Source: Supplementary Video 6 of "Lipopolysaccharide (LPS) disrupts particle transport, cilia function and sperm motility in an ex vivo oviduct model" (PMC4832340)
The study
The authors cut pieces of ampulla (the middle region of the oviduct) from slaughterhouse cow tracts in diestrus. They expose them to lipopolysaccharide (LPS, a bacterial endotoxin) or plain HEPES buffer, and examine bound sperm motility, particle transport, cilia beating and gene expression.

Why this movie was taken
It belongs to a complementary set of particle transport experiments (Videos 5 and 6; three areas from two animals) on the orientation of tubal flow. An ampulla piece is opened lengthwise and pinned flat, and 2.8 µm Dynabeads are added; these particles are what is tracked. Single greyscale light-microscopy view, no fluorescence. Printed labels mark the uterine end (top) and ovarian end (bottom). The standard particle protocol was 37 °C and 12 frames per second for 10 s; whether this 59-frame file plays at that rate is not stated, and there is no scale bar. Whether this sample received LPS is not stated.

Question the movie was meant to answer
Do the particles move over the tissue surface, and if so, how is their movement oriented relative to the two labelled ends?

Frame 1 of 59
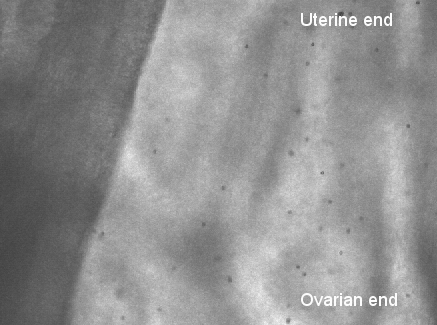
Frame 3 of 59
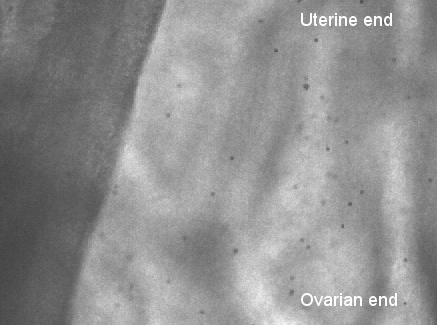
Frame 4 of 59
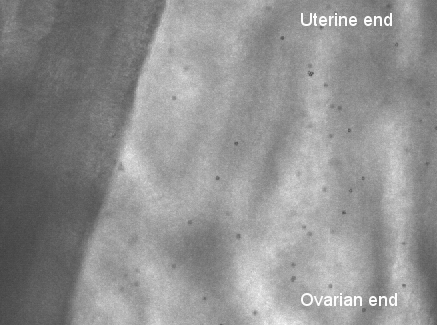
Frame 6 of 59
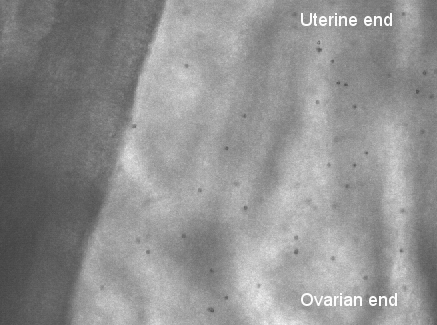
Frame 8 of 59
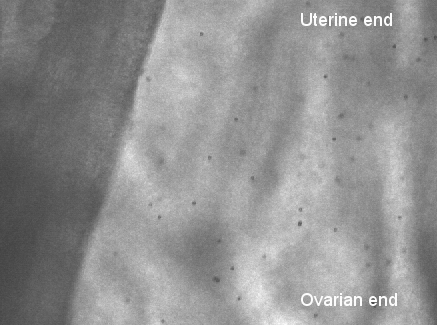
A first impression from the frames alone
The slow lane lies over the central folds, which tests ciliary drive against bath current. Pace is lowest over the central folds, slightly higher on the far flank and up to about 1.6-fold higher beside the oblique margin. Neighbouring sharp and blurred beads keep similar pace. Flow driven by a ciliated surface in an open bath should be fastest near that surface and weaken with height, whereas an imposed current should be slowest near the tissue. If the central folds are crests lying close to the beads, a slow lane there fits a bath current or poorly ciliated crests better than uniform ciliary drive. Crest and groove heights are unknown, so this is a test the movie suggests, not a conclusion. Lack of decay over 59 frames is also weak evidence for cilia, because a current in a bath a few millimetres deep, or thermal convection, could last several seconds.

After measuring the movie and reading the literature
Beads move fastest beside the fold edges
In opened cow oviduct, drifting beads move fastest next to the visible tissue edge and slowest in the middle of the bright area, which suggests drive by cilia on the fold edges rather than a dish current slowed by tissue, although no test with stopped cilia was possible.

Three decisive tests are missing and cannot be run on these files: stopping the cilia, rotating the tissue, and measuring bead height. The mechanism below is therefore inferred.

The oviduct wall is thrown into folds lined with beating cilia. The first reader saw that beads drift slowest over the middle of this view and up to 1.6-fold faster beside an oblique tissue edge, and argued that, if the middle is a crest, this fits a current in the dish better than cilia.

The speed pattern is real. All 294 tracks run towards the uterine end; the opposite search found none. Speed falls from 22.4 px/frame at the edge to 13.0 about 200 px away, then rises to 16.1 at the far flank. The edge-to-centre ratio is 1.65 (1.57-1.72; 11 and 78 tracks). Beads within 15 px are faster than those at 30-60 px in 8 of 8 bands along the margin.

The current reading is not supported. A current passing still tissue should slow towards it; here it speeds up. The centre is blurred and nothing shows it is a crest. The dark side of the edge holds no beads, although the search recovers 30 of 30 synthetic ones there, so it behaves like a wall.

The other particle movies agree only in part. Video 3 is fast towards both of its edges, but within 15 px of the right one only very faint, slow tracks were found, probably edge flicker. Video 5 is about twice as fast beside its in-focus surface as mid-field, then slower again over it. Video 4 shows a small rise from 2 tracks and a faster zone elsewhere.

Edges flicker more than camera noise predicts, and not in phase, so stage shake is unlikely. But there is no clear beat peak, and flicker is not strongest where beads are fastest. It only hints at cilia; Video 7 shows what real cilia give.

A later bovine study using this assay describes beads moving between two folds in focus, so I infer that the slow lane is the fluid farthest from ciliated flanks (about 70%). Speed highest at a ciliated edge is already established for airway cilia. The source paper gives direction and mean speed; I found no spatial profile in the passages read, Figs 3 and 4, or the supplement. What remains new is a small one: the edge-distance profile in this tissue, and a caution that mean speed depends on where beads are sampled.

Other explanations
1. Dish current or convection slowed by still tissue (about 12%). For: one-way, smooth, no decay over 59 frames; in Video 3 nothing fast was tracked within 15 px of the right edge. Against: speed should fall towards the edge, and in the main movie it rises to within 0-10 px. Survives only if the fast beads pass above or below the edge plane.
2. Poorly ciliated central crests (about 10%). For: would also make a slow lane. Against: nothing shows the centre is a crest. This is still ciliary drive.
3. Channel depth or narrowing (about 6%). Depth unknown; still edges would nonetheless slow close beads.
4. Tracking artefact (about 2%). Opposite-direction linking 0 of 294, no drift, pattern in 8 of 8 row bands.

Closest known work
PMC5510807 (opened): human nasal ciliated edges, bead tracking; fastest beads are closest to the edge and the profile is essentially parabolic. Same: fastest at the edge, decaying with distance. Different: airway, cilia seen beating, calibrated scale.
PMC6659645 (opened): bovine oviduct, same 2.8 µm bead assay between two in-focus folds; mean speed, no distance profile in the passages read.
PMC5510810 (abstract only): companion moving-wall model.
PMC4832340 (source, opened): direction and mean speed only.
Left as new: only the speed-against-edge-distance profile in bovine ampulla.

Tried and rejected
Bead blur as height: ambiguous. Brightness as a crest marker: no useful relation. Texture sharpness in Video 5: weak positive (rho 0.20), confounded by position. Beat frequency at the margin: no clear peak. Excess flicker in the far-left dark area: noise-fit failure at low brightness, ignored. My first wording, that fast near-edge beads share the plane of the sharp upper margin, was narrowed: most near-edge steps are beside the blurrier lower margin. My first claim of a clear repeat in Video 5 was reduced to partial.

